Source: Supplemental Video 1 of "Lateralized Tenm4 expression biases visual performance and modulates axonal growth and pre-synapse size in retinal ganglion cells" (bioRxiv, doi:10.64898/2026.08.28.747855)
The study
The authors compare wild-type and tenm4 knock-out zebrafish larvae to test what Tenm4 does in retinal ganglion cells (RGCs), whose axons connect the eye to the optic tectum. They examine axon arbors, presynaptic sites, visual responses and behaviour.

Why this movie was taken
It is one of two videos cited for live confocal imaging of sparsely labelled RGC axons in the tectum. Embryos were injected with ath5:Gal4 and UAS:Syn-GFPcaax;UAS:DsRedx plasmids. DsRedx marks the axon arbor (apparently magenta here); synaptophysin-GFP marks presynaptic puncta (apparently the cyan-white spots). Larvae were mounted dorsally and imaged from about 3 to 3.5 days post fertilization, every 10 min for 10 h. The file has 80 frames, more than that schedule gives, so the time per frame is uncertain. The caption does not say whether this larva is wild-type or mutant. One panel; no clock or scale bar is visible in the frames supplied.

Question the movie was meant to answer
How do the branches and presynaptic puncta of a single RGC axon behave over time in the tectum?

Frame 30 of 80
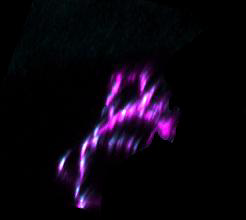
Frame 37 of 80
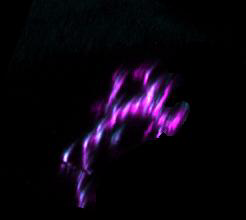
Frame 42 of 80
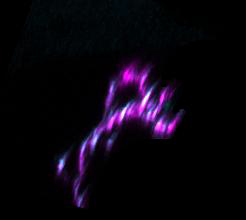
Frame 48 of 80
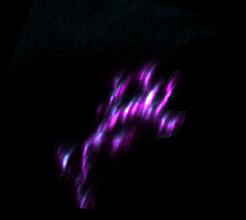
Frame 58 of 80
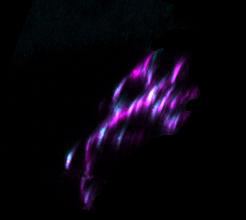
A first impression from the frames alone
The entering axon loses its synaptophysin-GFP while the distal arbor keeps or gains it. Seen: the shaft is bright in both markers through about frame 30, then becomes a thin, dim, DsRedx-dominated line; its last clear GFP spot, near the cut end, is gone by about frame 66. Distal clusters and the lone cluster stay bright meanwhile. Measured in the summary: shaft GFP falls to about a tenth, its GFP relative to DsRedx roughly halves, and the distal ratio about doubles. Known: vesicle precursors are mobile and immature sites can dismantle. Inference: the neuron may clear presynaptic material from the entering axon and concentrate it in the arbor within hours, so maturation would include proximal removal as well as distal addition. Bleaching alone should not give opposite ratio changes in two parts of one axon. Depth change or thinning of the shaft could explain the shared dimming but not easily the ratio.

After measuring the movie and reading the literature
Axon trunk loses presynaptic marker as arbor grows
In one growing fish retinal axon (1 of 1 filmed in this view), the trunk leading into the branches first gains and then loses most of its fluorescent presynaptic marker, while a neighbouring cluster and the outer branches keep most of theirs; the cause is untested, and the one other filmed axon does not show it.

What could not be tested comes first. There are no raw stacks, no second wild-type axon and no way to follow the lost protein, so the cause is open. The one other movie does not repeat the finding.

In the single axon of Video 1, the trunk between the lower cut end and the first bend carries strong synaptophysin-GFP until about frame 30. By frames 66-70 trunk GFP has fallen from 59 to 7.5 and DsRedx from 118 to 33, so their ratio falls from 0.51 to 0.23. Separate GFP peaks on it go from 2-4 per frame to none by frames 76-80. At the Methods' 10 min per frame this would be about six hours, though the frame interval is not confirmed. The first reader missed the start: the ratio first rose from 0.30 to 0.55. The trunk filled, then emptied.

The outer arbor's mean GFP is flat; its ratio rises because red fades. Summed distal GFP rises by about half of what the trunk loses, alongside a larger area, so net transfer is neither shown nor excluded.

Depth is the main worry. Spots are stretched along one oblique axis, measured at 65-71 degrees, which I infer to be the optical axis. The lone cluster beside the trunk, at the same place along that axis, keeps its ratio (0.84 to 0.84) and 65% of its GFP, while the matched trunk strip keeps about 11% and its ratio falls from 0.45 to 0.21; the choice of angle hardly matters. Dim-pixel and offset tests agree. Local loss is better supported than optics, but tissue lying over the trunk alone is not excluded.

Red also falls more on the trunk than elsewhere, and short side processes beside it disappear. The likeliest reading is loss of vesicle clusters from the trunk and its transient branches, with thinning. Part may be retracted branches overlapping in projection.

In Video 2, a mutant by shape, the corresponding first segment stays GFP-rich (ratio 1.3-1.6 to the end), and the axon before it rises and then partly falls as it leaves view. With one cell each, genotype cannot be blamed.

Fig. S3 shows the wild-type trunk turning magenta by 10 h, without comment. Figs 2, 3 and S4 plot whole-arbor values only. Near-balanced gain and loss of such puncta in zebrafish RGC arbors is known. What is left as new is a net, trunk-wide loss in one axon. Counting puncta per segment in the authors' five wild-type stacks would settle it.

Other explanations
1) Depth, stack-end clipping or scattering (about 10%): the trunk is near the straight lower edge and green scatters more. Against: the lone cluster, matched along the measured axis, keeps its ratio, and its position varies by only 2.5-2.7 px SD in frames 26-80. Tissue lying over the trunk alone is not excluded. 2) Projection overlap (about 15%): GFP belonged to side branches in front of or behind the trunk that retracted; may also contribute to the best reading. 3) Bleaching alone (under 5%): does not give opposite ratio changes in one axon. 4) Display scaling or dim-pixel colour error (under 5%): matched-intensity and offset tests oppose it. 5) Net transfer from trunk to distal arbor (not shown): mean distal GFP flat; the rise in summed distal GFP is about half the trunk loss and goes with larger area (4756 to 5640 px), but bleaching and overlap make the budget unreliable.

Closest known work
Nearest: PMC6145912 (opened): synaptophysin-EGFP in single zebrafish RGC arbors at 10 min intervals, 4-5 dpf; in 4 h puncta equal to about 182% of the initial number are added and 175% lost. Same process; left as new is only a net, segment-wide loss on one trunk at about 3-3.5 dpf, in one cell. PMC5869020 (opened): fly motor arbors; Bruchpilot spots come to line all but the most proximal branches; similar end pattern, different cell, marker and no clearance of a filled trunk. PMC3512030 (opened): synaptophysin-GFP boutons appear and vanish in GABAergic axons, probably redistributed to neighbouring sites. PMC6773694 (opened): callosal synaptophysin boutons, formation then elimination in some fields. PMC6138929 and PMC10213524 (opened): Xenopus RGC work, no matching result in the passages read. Meyer and Smith 2006 (zebrafish RGC synaptophysin imaging, cited) was not found in the search and may contain it.

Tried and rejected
First trunk tracker jumped to the lone cluster in some late frames (60, 70, 75, 80); its trunk and lone values are discarded. Rebuilt path used; overlays still wander a few px at the foot, and three widths agree. First lone-cluster tracking drifted; re-detected with a fixed box and measured axis, same result. "Distal gains GFP" rejected as a local statement: mean flat. "Material moves distally" not supported. Generality rejected for now: Video 2 first segment does not clear. Video 2 nodes were placed by eye and interpolated, so its ratios are approximate. Ten searches used; none found trunk-specific clearance in RGCs.

